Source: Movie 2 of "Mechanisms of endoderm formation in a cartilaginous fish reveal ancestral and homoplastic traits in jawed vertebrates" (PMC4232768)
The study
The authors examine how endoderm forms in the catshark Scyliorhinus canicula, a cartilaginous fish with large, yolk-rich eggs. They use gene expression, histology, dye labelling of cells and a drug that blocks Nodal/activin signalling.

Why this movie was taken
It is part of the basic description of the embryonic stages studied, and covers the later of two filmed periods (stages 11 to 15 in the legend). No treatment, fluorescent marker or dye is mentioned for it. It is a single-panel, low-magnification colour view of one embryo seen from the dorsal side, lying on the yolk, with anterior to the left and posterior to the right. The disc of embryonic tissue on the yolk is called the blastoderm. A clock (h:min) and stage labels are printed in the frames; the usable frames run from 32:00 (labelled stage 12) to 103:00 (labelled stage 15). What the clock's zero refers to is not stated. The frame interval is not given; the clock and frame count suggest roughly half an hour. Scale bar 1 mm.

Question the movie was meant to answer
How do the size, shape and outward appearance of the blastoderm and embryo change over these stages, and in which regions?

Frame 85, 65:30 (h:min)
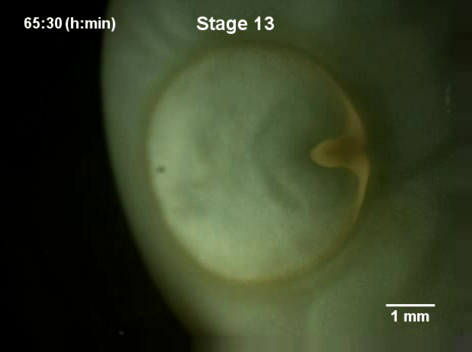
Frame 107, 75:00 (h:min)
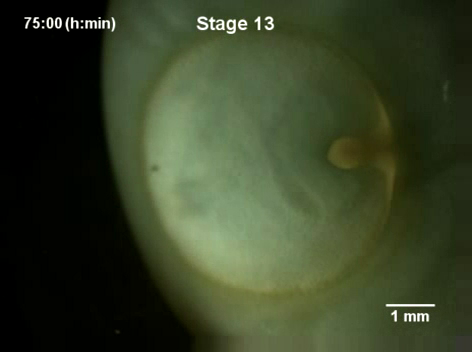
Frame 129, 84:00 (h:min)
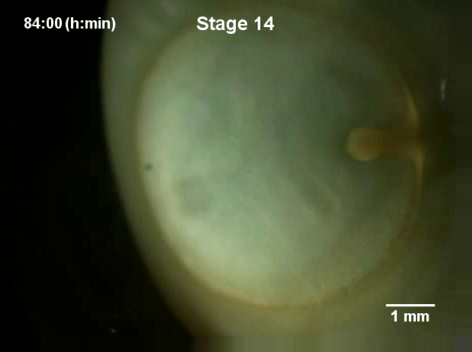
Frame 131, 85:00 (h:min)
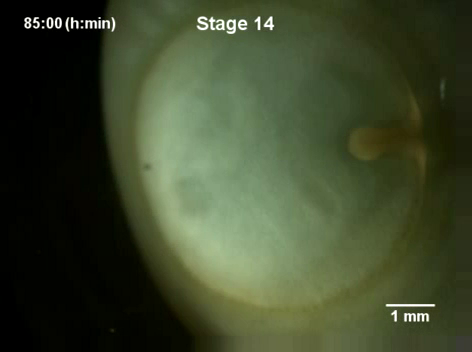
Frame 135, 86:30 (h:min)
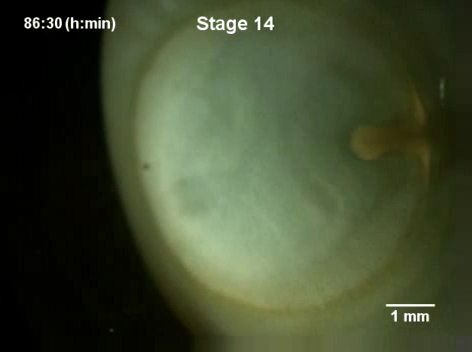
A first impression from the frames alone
Backward movement of the embryo is a bounded fast phase, about 67:30 to 86:30, with slow phases on both sides. Seen: the head tip barely moves from 56:30 to 67:30 (about 0.01 mm per hour), retreats at about 0.05 mm per hour until 86:30, then falls to about 0.02 mm per hour from 87:30 to 95:30 and again from 96:00 to 103:00. The posterior margin goes from about 0.03 to 0.07 and back to about 0.04 mm per hour. The notes describe the speed-up but not that it ends. Inference: a developmental phase of easier spreading, perhaps from changed sheet tension or changed contact with the yolk syncytial layer. Warming or cooling of the dish is a strong alternative, because the lighting changes near 84:00 and the egg is repositioned at 87:00, close to the slowdown. The head lies near the middle of the visible yolk after repositioning, so foreshortening alone should not cause such a large drop.

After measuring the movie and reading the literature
Shark embryo suddenly slides backward across its yolk
In the one filmed catshark egg, the back half of the tissue disc abruptly began to spread two to three times faster and carried the young embryo backward, while the embryo's own lengthening rose by only about a quarter; the cause is unknown, and the apparent end of the fast period coincides with someone moving the egg.

This is one embryo, without a temperature log, so neither repetition nor a thermal cause can be tested, and the reported end of the fast phase did not survive checking.

A shark embryo forms at the back rim of a disc that is itself spreading over the yolk. It can be displaced by its own lengthening or by being carried with the rim. From 56:30 to 66:30 the head tip hardly moves (0.009 mm/h) while the rim advances at about 0.03 mm/h; axis growth is the difference. At about 67:00 the head speeds up to 0.041 mm/h within roughly an hour. All five rim points tracked within 70 degrees of the posterior pole turn between 66.25 and 68.75 h and become 1.9-3.2 fold faster. Mean axis elongation rises only from 0.019 to 0.025 mm/h. So most of the change is faster spreading that carries the embryo backward, with a modest rise in elongation. I first measured elongation with the lower arm alone and thought it constant; the upper arm shows a clear rise.

The egg outline and an inner blotch stay near still and the anterior dot moves the other way, so the egg did not slide. Warming is not favoured, because rim, elongation and anterior dot change by quite different factors, but since all three rise it cannot be dismissed. A snag or drying yolk surface in an egg with an opened shell also fits a sharp onset, and the two sides turn one to two hours apart.

The end is unsafe. The head's x-velocity had eased from 0.049 (76-79 h) to 0.038 mm/h (80-83 h) before lighting changed at 84:00, which hints at real slowing. The large drop, from 0.033 to 0.014, falls exactly across the repositioning at 87:00, a clean shift with no zoom and little rotation. Later speeds rise to 0.024 and fall to 0.010. Against the blotch they return to fast-phase values; against a groove behind the rim they stay low.

Mechanism is untested: rim attachment, yolk-surface resistance and sheet tension are all inference. A crease in the sheet fades five hours too early to be the trigger.

The source paper reports no rates in its text, eight figures or supplement. The nearest phenomenon is the fly serosa, which resumes spreading after decoupling from the yolk sac; the nearest catshark study, in the passages read, has no live speeds. What is left is a measured speed step in one egg, worth repeating in several undisturbed eggs at logged temperature.

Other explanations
1) Warming then cooling of the dish. For: rim, elongation and anterior dot all rise to some degree. Against: by 1.9-3.2 fold, 1.3 fold and 1.2 fold respectively, and one uniform rate change should be similar everywhere, although the dot is foreshortened near the egg edge. The paper gives 17 °C for egg keeping only. About 12% for the onset; untestable without a log, and open for the 84-87 h drop.

2) Release of a mechanical snag, or yolk-surface settling or drying at the shell window. For: sharp, one egg, two sides not simultaneous. Against: nothing visible at 67 h, and broad rather than pointlike. About 25%.

3) Rigid egg roll or stage drift. Against for the onset: outline and blotch near still, dot and posterior rim move in opposite directions. For the end: leftward drift of blotch and glints in 96-103 h does affect the rates. About 5% for the onset.

4) Clock error. Against: regular digits and unequal rate changes. Under 3%.

5) Slack in the sheet used up. The dark crease has faded by 62 h, five hours before the break. At most preparatory.

6) Foreshortening change at 87:00. Geometry unchanged; rejected for that step.

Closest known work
Nearest in the animal: PMC1847705 (opened, passages read), catshark axis formation. Same species and stages, with epiboly, posterior overhang and head-to-tail axis growth timed by markers; the passages read give no live speeds.

Nearest in the phenomenon: PMC6231767 (opened, passages read), scuttle fly serosa, whose spreading pauses and resumes after it decouples from the yolk sac. Same kind of speed step, in an insect, with a tested mechanism.

PMC9490332 (opened, passages read), chick rim cells crawl at 200-550 µm/h and create tension. PMC10241863 (opened, passages read), chick membrane tension falls with age and affects spreading and elongation. Both are related mechanics in another animal.

Left as new: a measured step-up in rim spreading at stage 13 in one catshark egg, exceeding the rise in axis elongation. Searches found no shark or ray blastoderm speeds; Ballard 1993 could not be read.

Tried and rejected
An exhaustive template tracker returned nothing and was replaced. A polar redness tracker hit its limits after 76 h and was replaced by rim-point tracking; three of those points had minimum correlations of 0.80-0.85, and those at 165 and 180 degrees locked onto the static egg outline rather than the rim, so they are excluded. My first claim that elongation is constant was withdrawn: it held for the lower arm only. My first claim that the speed-up is only posterior was widened to the sides. Yolk features beside the rim track poorly in the first segment, so yolk flow is unknown. Crease as trigger rejected on timing. 'Bounded phase with slow phases on both sides' rejected as stated.

